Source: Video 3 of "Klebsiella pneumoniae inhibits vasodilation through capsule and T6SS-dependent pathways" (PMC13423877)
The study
The authors ask how the bloodstream pathogen Klebsiella pneumoniae affects blood vessel function, using rat mesenteric arteries kept alive outside the body, cultured human endothelial cells and infected mice.

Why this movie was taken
It belongs to the basic test of the vessel model, alongside movies of non-infected vessels and of another acetylcholine dose. A small mesenteric artery from a male Sprague Dawley rat is tied between two glass cannulas in a pressure myograph (70 mmHg, 37 °C). K. pneumoniae strain ATCC43816 (label "Kp43816") was put inside the vessel for 1 h. In the protocol, 10 µM phenylephrine is then added to constrict the vessel, followed by acetylcholine, a standard endothelium-dependent dilator. The label "100nM Ach" marks acetylcholine in the chamber. Single panel, greyscale infrared transmitted-light view with no fluorescent marker; the vessel is the dark vertical band. The measurement is its outer diameter. No clock or scale bar is visible in the frames seen; frame interval is not stated. Whether phenylephrine was added before the first frame is not stated.

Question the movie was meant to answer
What does the outer diameter of an infected artery do when 100 nM acetylcholine is added?

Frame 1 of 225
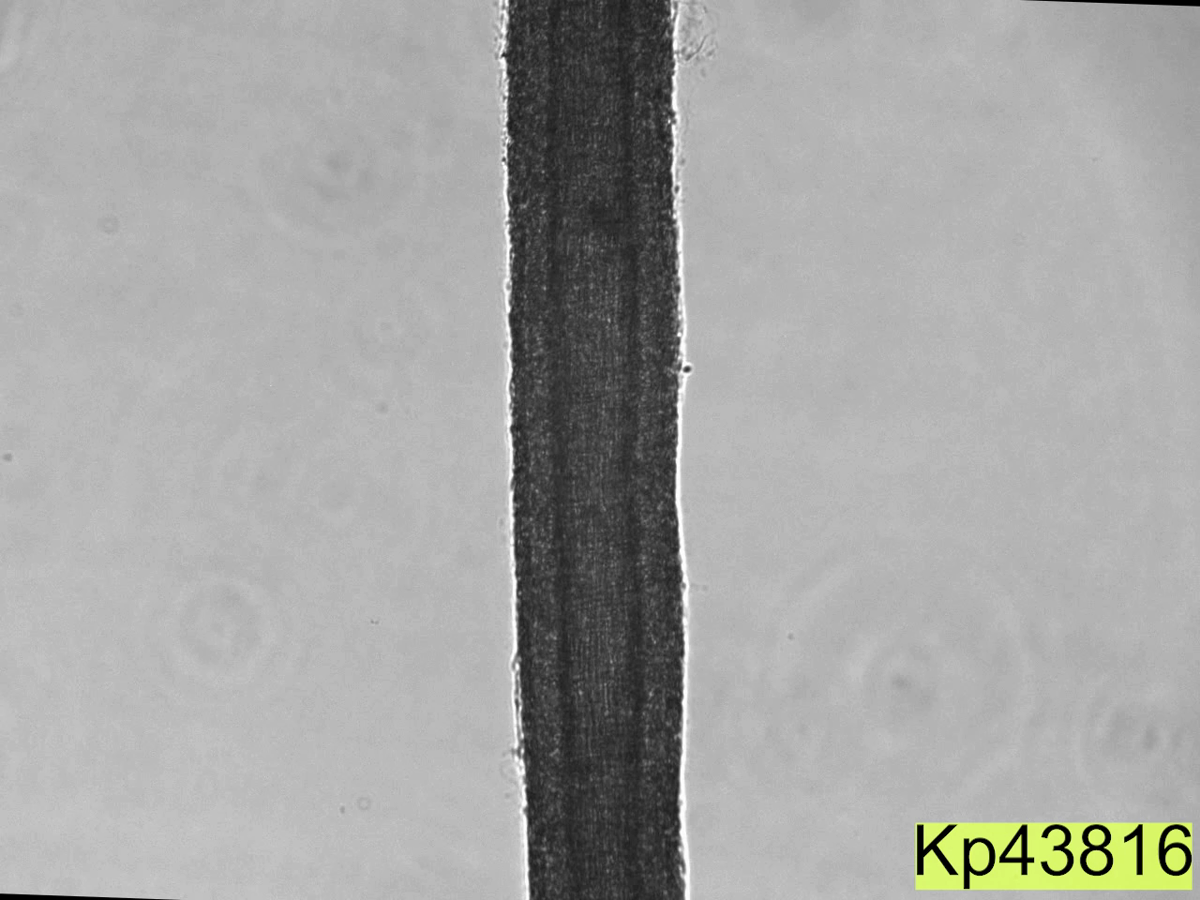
This is a living resistance artery, a tube whose calibre is set by smooth muscle wrapped around an endothelial lining. Phenylephrine activates muscle α1-adrenoceptors, raising calcium and shortening the cells against the 70 mmHg pressure inside. Acetylcholine normally opposes this indirectly: endothelial muscarinic receptors raise endothelial calcium, which drives nitric oxide synthesis and, in small mesenteric arteries especially, hyperpolarisation that spreads to the muscle. The muscle then relaxes and pressure pushes the wall outward. Because Klebsiella was placed in the lumen for an hour, it met the endothelium first, so the experiment asks whether that lining can still order the muscle to relax. A failed dilation alone would not separate lost endothelial signalling from muscle that cannot respond.

No acetylcholine label is present yet, so this is the state before the dilator. The artery appears constricted: its walls are thick relative to the narrow lumen, which lies between the two dark lines running along the vessel. Phenylephrine has probably already acted, though a single frame cannot show this without a relaxed diameter for comparison. The muscle holds a fairly even calibre along the segment, with only slight undulation of the outer edge and no local spasm. Individual bacteria and endothelial cells cannot be resolved.

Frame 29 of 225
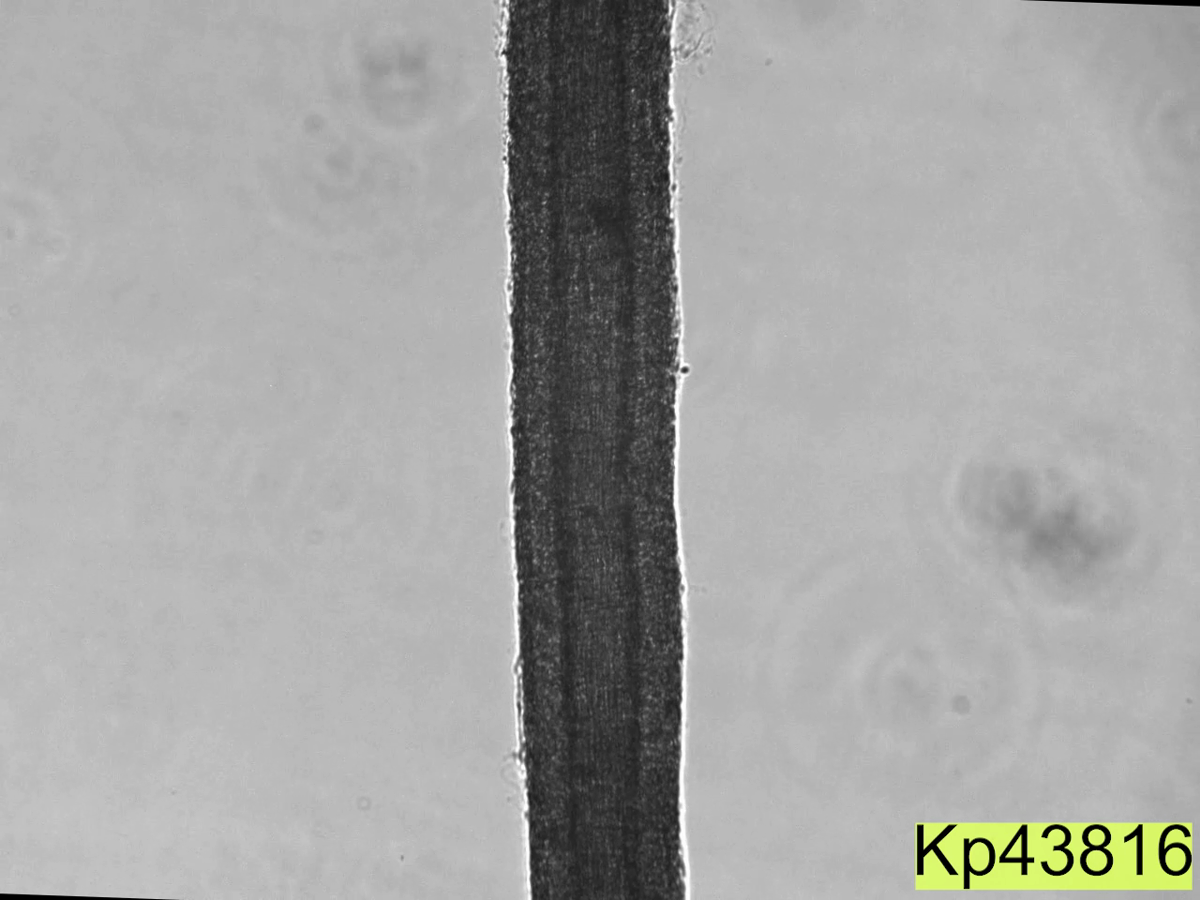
The infected artery's smooth muscle is contracting and relaxing in rhythm: the outer diameter swings by about 2% roughly every four frames. The inner dark lines move apart and together with the outer walls, so the lumen breathes too, and the cycles run in step along most of the segment, fading only toward its narrower end.

This is most likely vasomotion. In rat mesenteric arteries, micromolar phenylephrine produces it through cyclic calcium entry by L-type channels, and it is lost when endothelial nitric oxide synthesis is blocked (PMC7418934). Its presence suggests that phenylephrine is already acting and that the lining, after an hour with Klebsiella, may still be supplying some nitric oxide. Pressure pulses from the apparatus could also move the wall, and this stretch alone cannot exclude them.

The swings shrink a little, from about 2.5% to under 2%, while the average diameter hardly changes. Acetylcholine is still not labelled, so this is an oscillating baseline against which only a dilation clearly larger than 2% would stand out.

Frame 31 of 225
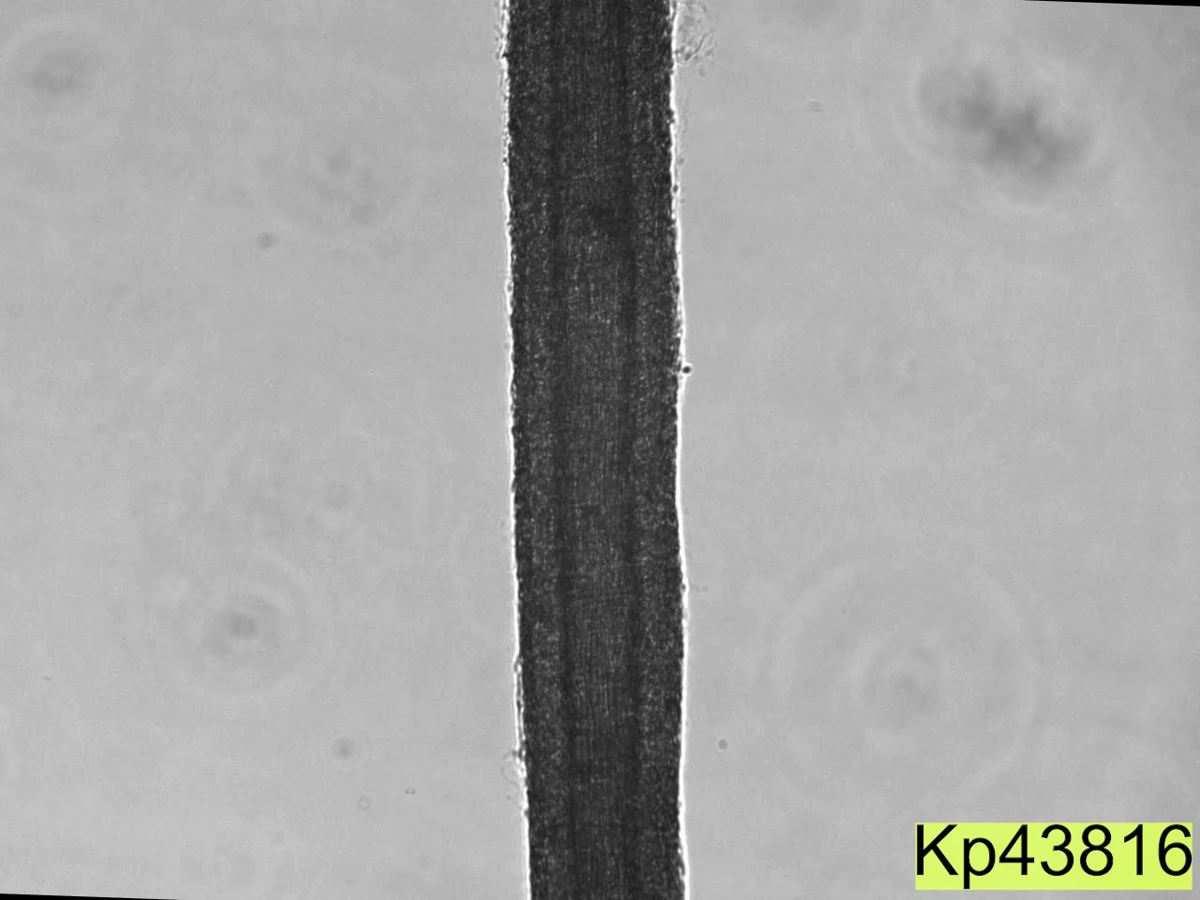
The infected artery passes through about half of one vasomotion cycle between these frames: the muscle relaxes slightly, the outer diameter rises by about 1% and the inner dark lines move apart with it. The walls return to the narrower position within the next two or three frames of each cycle, so this is rhythm rather than dilation. With no acetylcholine label, it extends the baseline but does not test the endothelium.

The chamber fluid is moving and carries loose material past the vessel, so the bath is not stagnant. That matters for the coming test, because acetylcholine added to the chamber arrives on the outer side. It must diffuse through the adventitia and muscle to reach endothelial muscarinic receptors, whereas the bacteria were given from the lumen. Some delay between adding the drug and any dilation would therefore be expected even with a healthy endothelium.

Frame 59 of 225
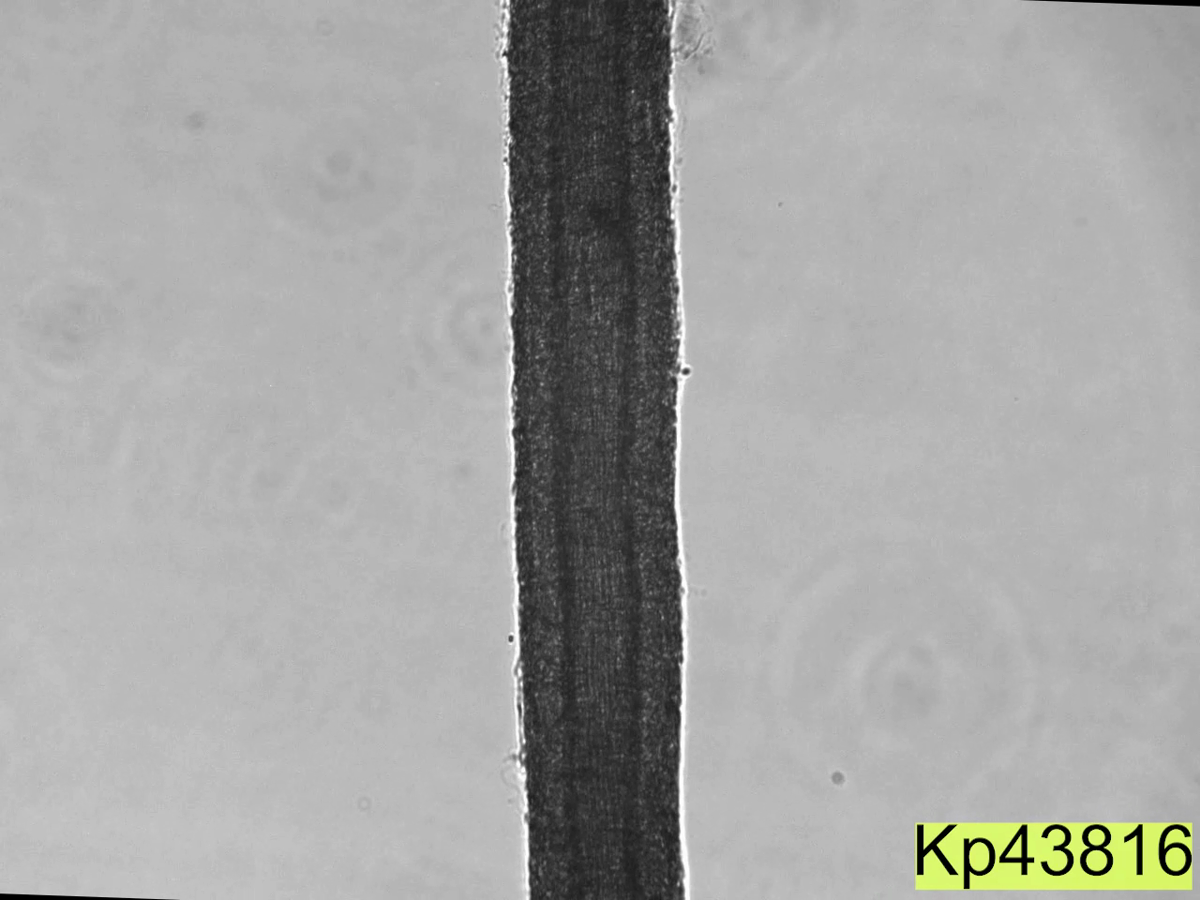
The infected artery is losing its vasomotion. The swings in diameter fall from about 2% to about 1%, and the cycle lengthens from four frames to eight or nine. Meanwhile the muscle shortens slightly, with the average diameter edging down by a few tenths of a percent. A change of rhythm like this argues against a steady pump pulse and for a change in the muscle itself.

Vasomotion needs muscle cells to cycle their calcium together. In rat mesenteric arteries that depends on exchange with the endothelium, particularly nitric oxide and cGMP (PMC7418934). The fading could therefore mean that the infected lining's nitric oxide supply is falling. It could equally mean that phenylephrine tone is settling into steadier contraction, or that the cells are losing synchrony; the movie does not separate these.

Acetylcholine is still unlabelled, so this is baseline, but a slightly tightening one. Any later widening would run against the existing drift.

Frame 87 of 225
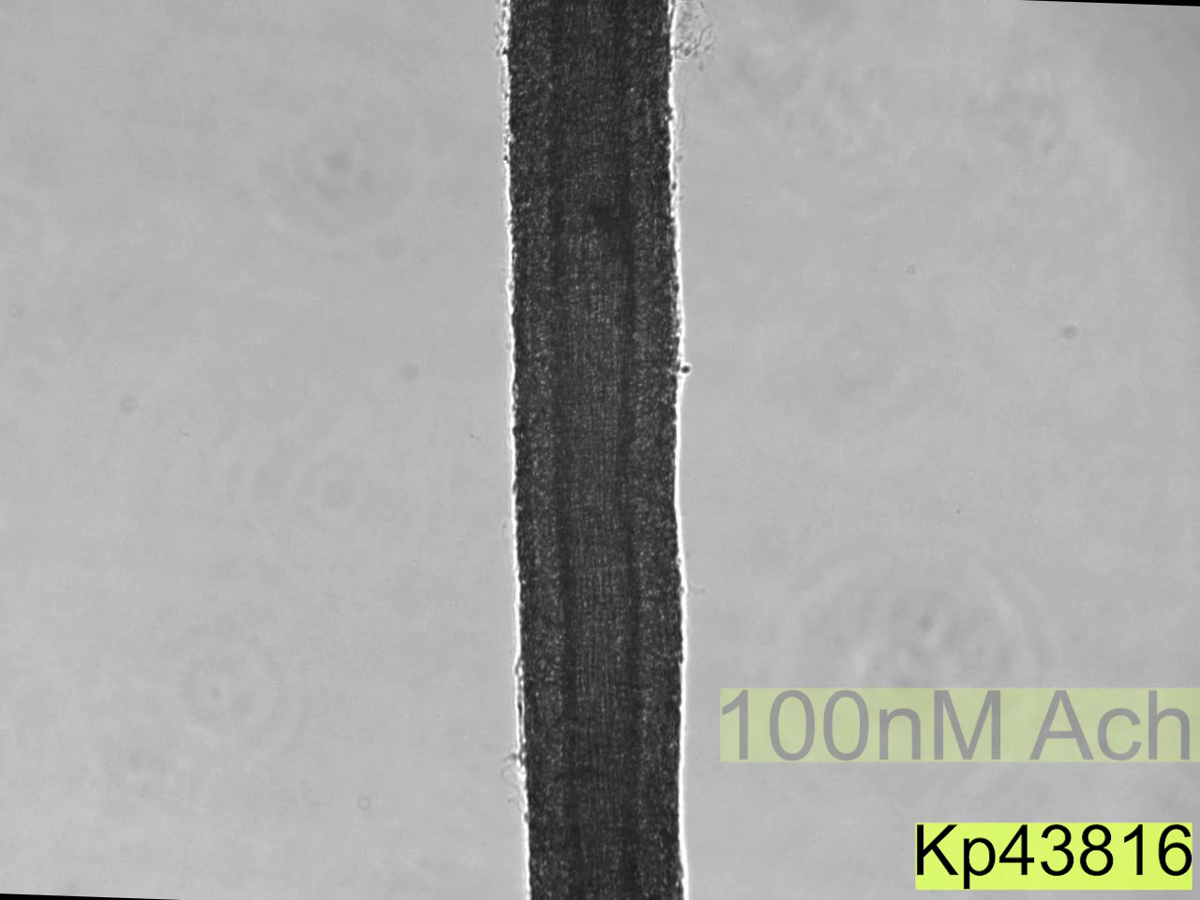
Acetylcholine is only now being marked as present, the label having first appeared about four frames ago, and the infected artery has not dilated. Its muscle has instead tightened a little further over this interval. Slow waves about eleven frames apart and 1% deep ride on a narrowing of just under 1%, and the average diameter is now roughly 1.5% below that of the first ten frames.

The drug must still mix through the bath and cross the wall to the endothelium, so this is the starting point of the test. In healthy rat mesenteric arteries, 100 nM is usually on the steep part of the response curve. There, the size of the dilation depends on how well muscarinic receptors are coupled to endothelial calcium, nitric oxide and hyperpolarisation. In the study's non-infected vessel this dose widens the artery by about two thirds, so a working endothelium should move both walls outward far beyond the small waves and drift seen here.

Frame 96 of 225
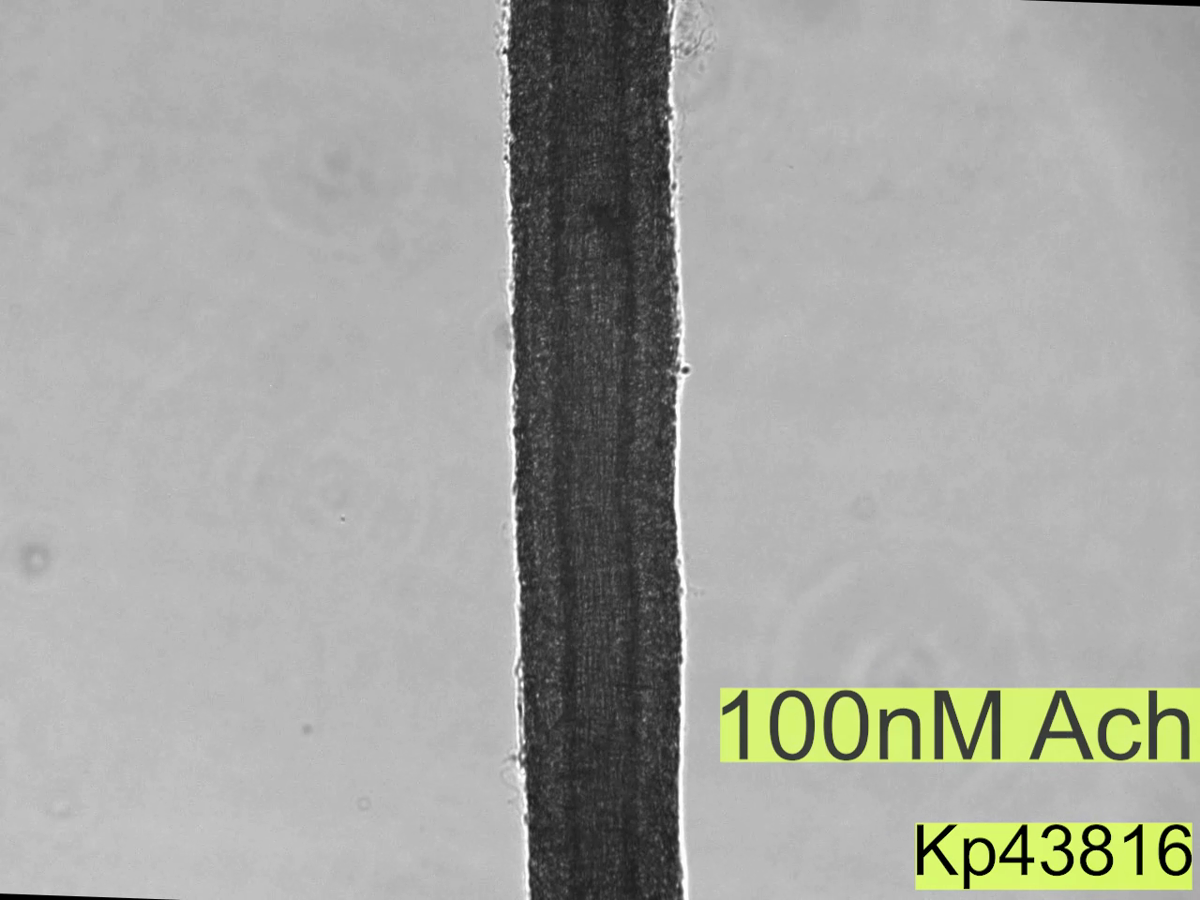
The infected artery has not dilated in the 13 or so frames since acetylcholine was first marked. Its smooth muscle holds the outer walls and narrow lumen, with the diameter drifting down by only a few tenths of a percent. There is no distinct constriction either. That matters because acetylcholine can contract muscle directly through its own muscarinic receptors in some arteries once the endothelium is lost, and no clear effect of that kind shows here so far.

The label is an added overlay and does not track drug concentration, and the elapsed time is unknown. The study's non-infected vessel gives a rough guide: it began to widen five or six frames after its own label appeared, and by 13 frames it was about 40% wider. If the two movies share a frame interval, a healthy lining should already have relaxed this muscle. Slower drug arrival remains possible, and muscle unable to relax would look the same.

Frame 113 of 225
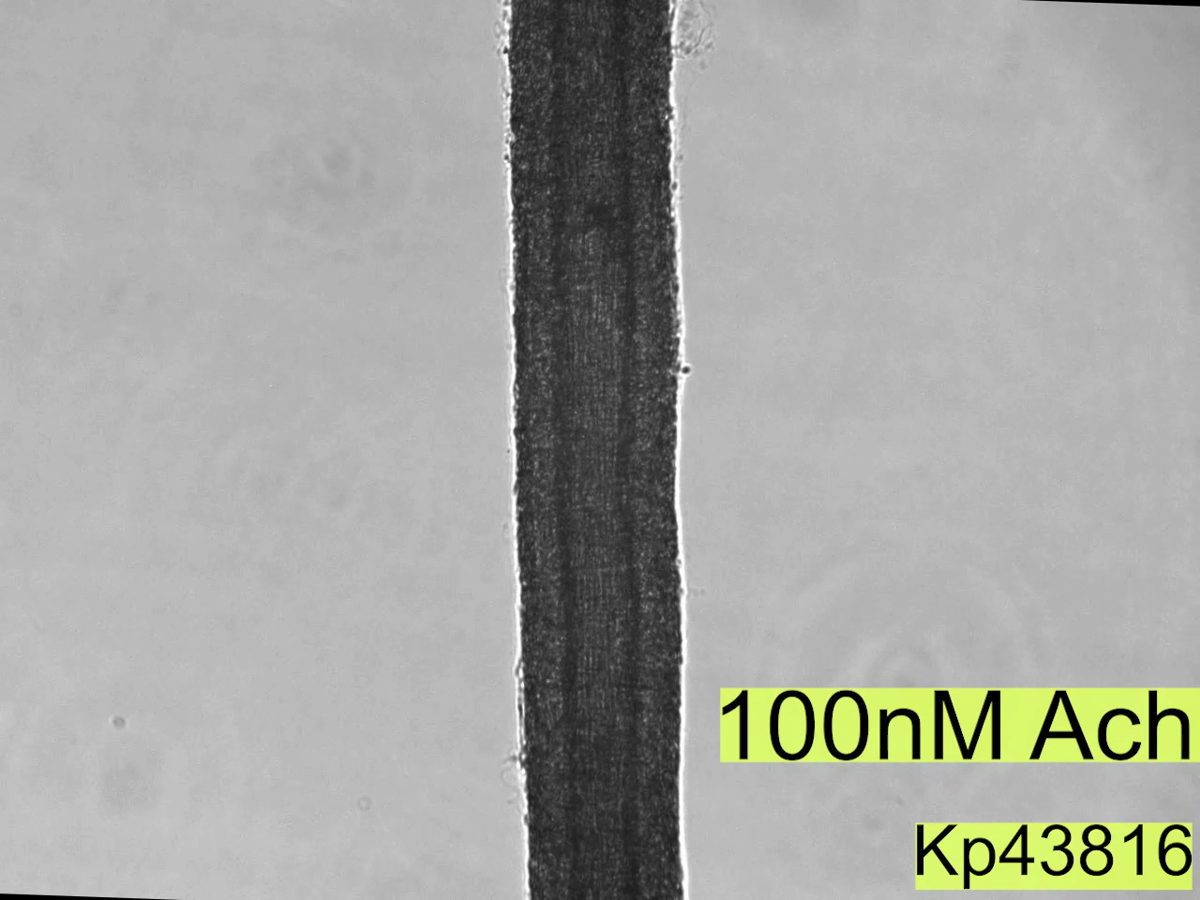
The infected artery still has not dilated about 30 frames after acetylcholine was first marked. The outer diameter changes by no more than about 1%, so whatever the endothelium is sending is not enough to relax the muscle. No brief widening that then fades is visible, which argues against a short-lived response being missed. In the study's non-infected vessel, the same dose had widened the artery by about three fifths at the equivalent frame.

The vessel shows no responsive patch along the visible segment. In healthy mesenteric arteries, endothelial hyperpolarisation spreads through gap junctions, so a responsive patch can relax neighbouring muscle. The silence fits a lining that is weakened throughout, but it fits equally well with muscle that cannot relax or drug that has not yet reached the endothelium.

Vasomotion has now nearly vanished, with swings of well under 1%, so the muscle is in steady rather than cycling contraction. Loose material drifting through the bath makes poor mixing a less likely explanation, though it does not show drug delivery.

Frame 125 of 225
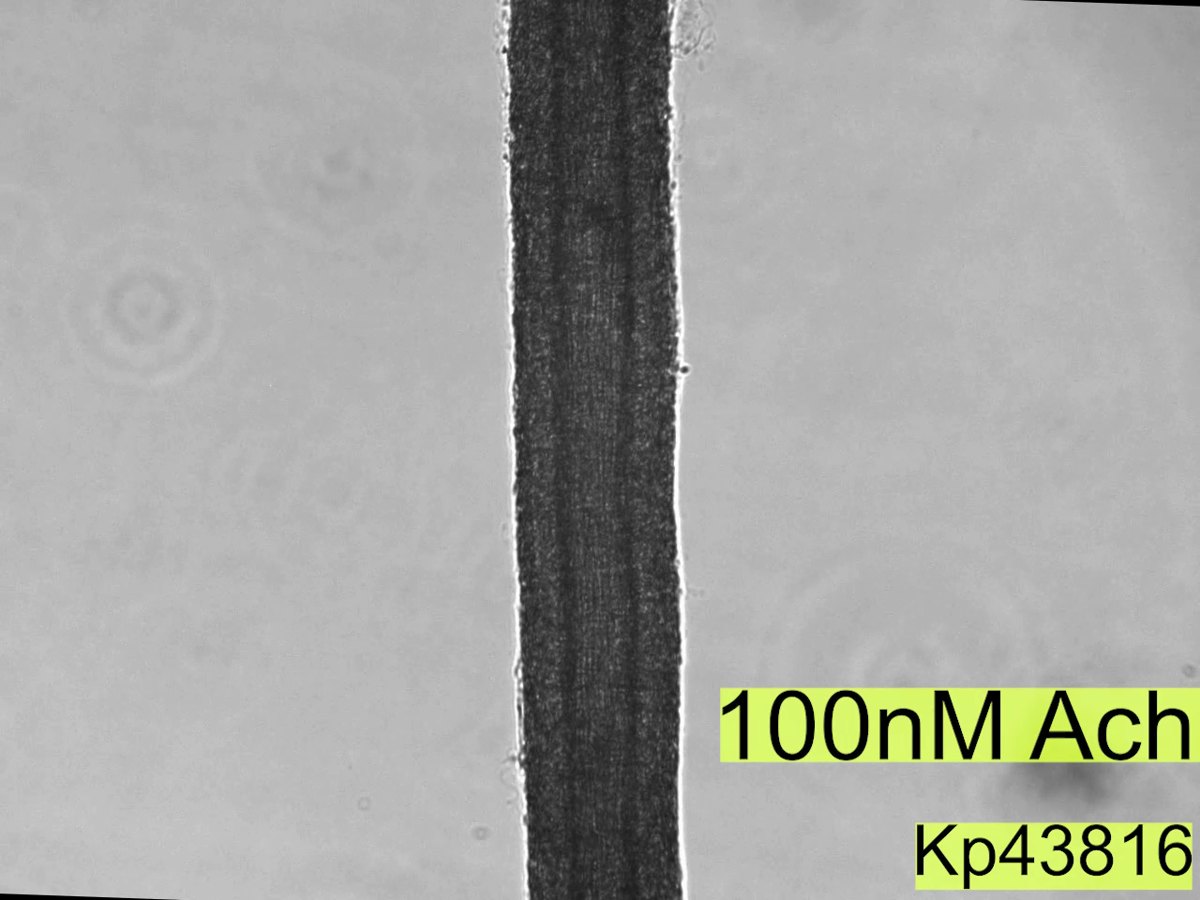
The infected artery still has not dilated, now about 42 frames after acetylcholine was first marked: the smooth muscle holds the outer walls and narrow lumen in place, with no gradual outward creep. A slow or delayed relaxation, one way a partly impaired endothelium could show itself, has therefore not begun within this stretch.

Outer diameter reports only the last step of the chain. The endothelial cells could be binding acetylcholine and raising calcium, yet release too little nitric oxide or hyperpolarise too weakly to overcome the muscle's contraction. The study's separate calcium movie makes this plausible: with 100 nM acetylcholine, the calcium signal of the Klebsiella-infected vessel rose at least as much as the control's. If this artery behaves likewise, the fault would lie after the calcium rise, in nitric oxide production, hyperpolarisation or their passage to the muscle. This movie cannot show which, and muscle unable to relax would look the same.

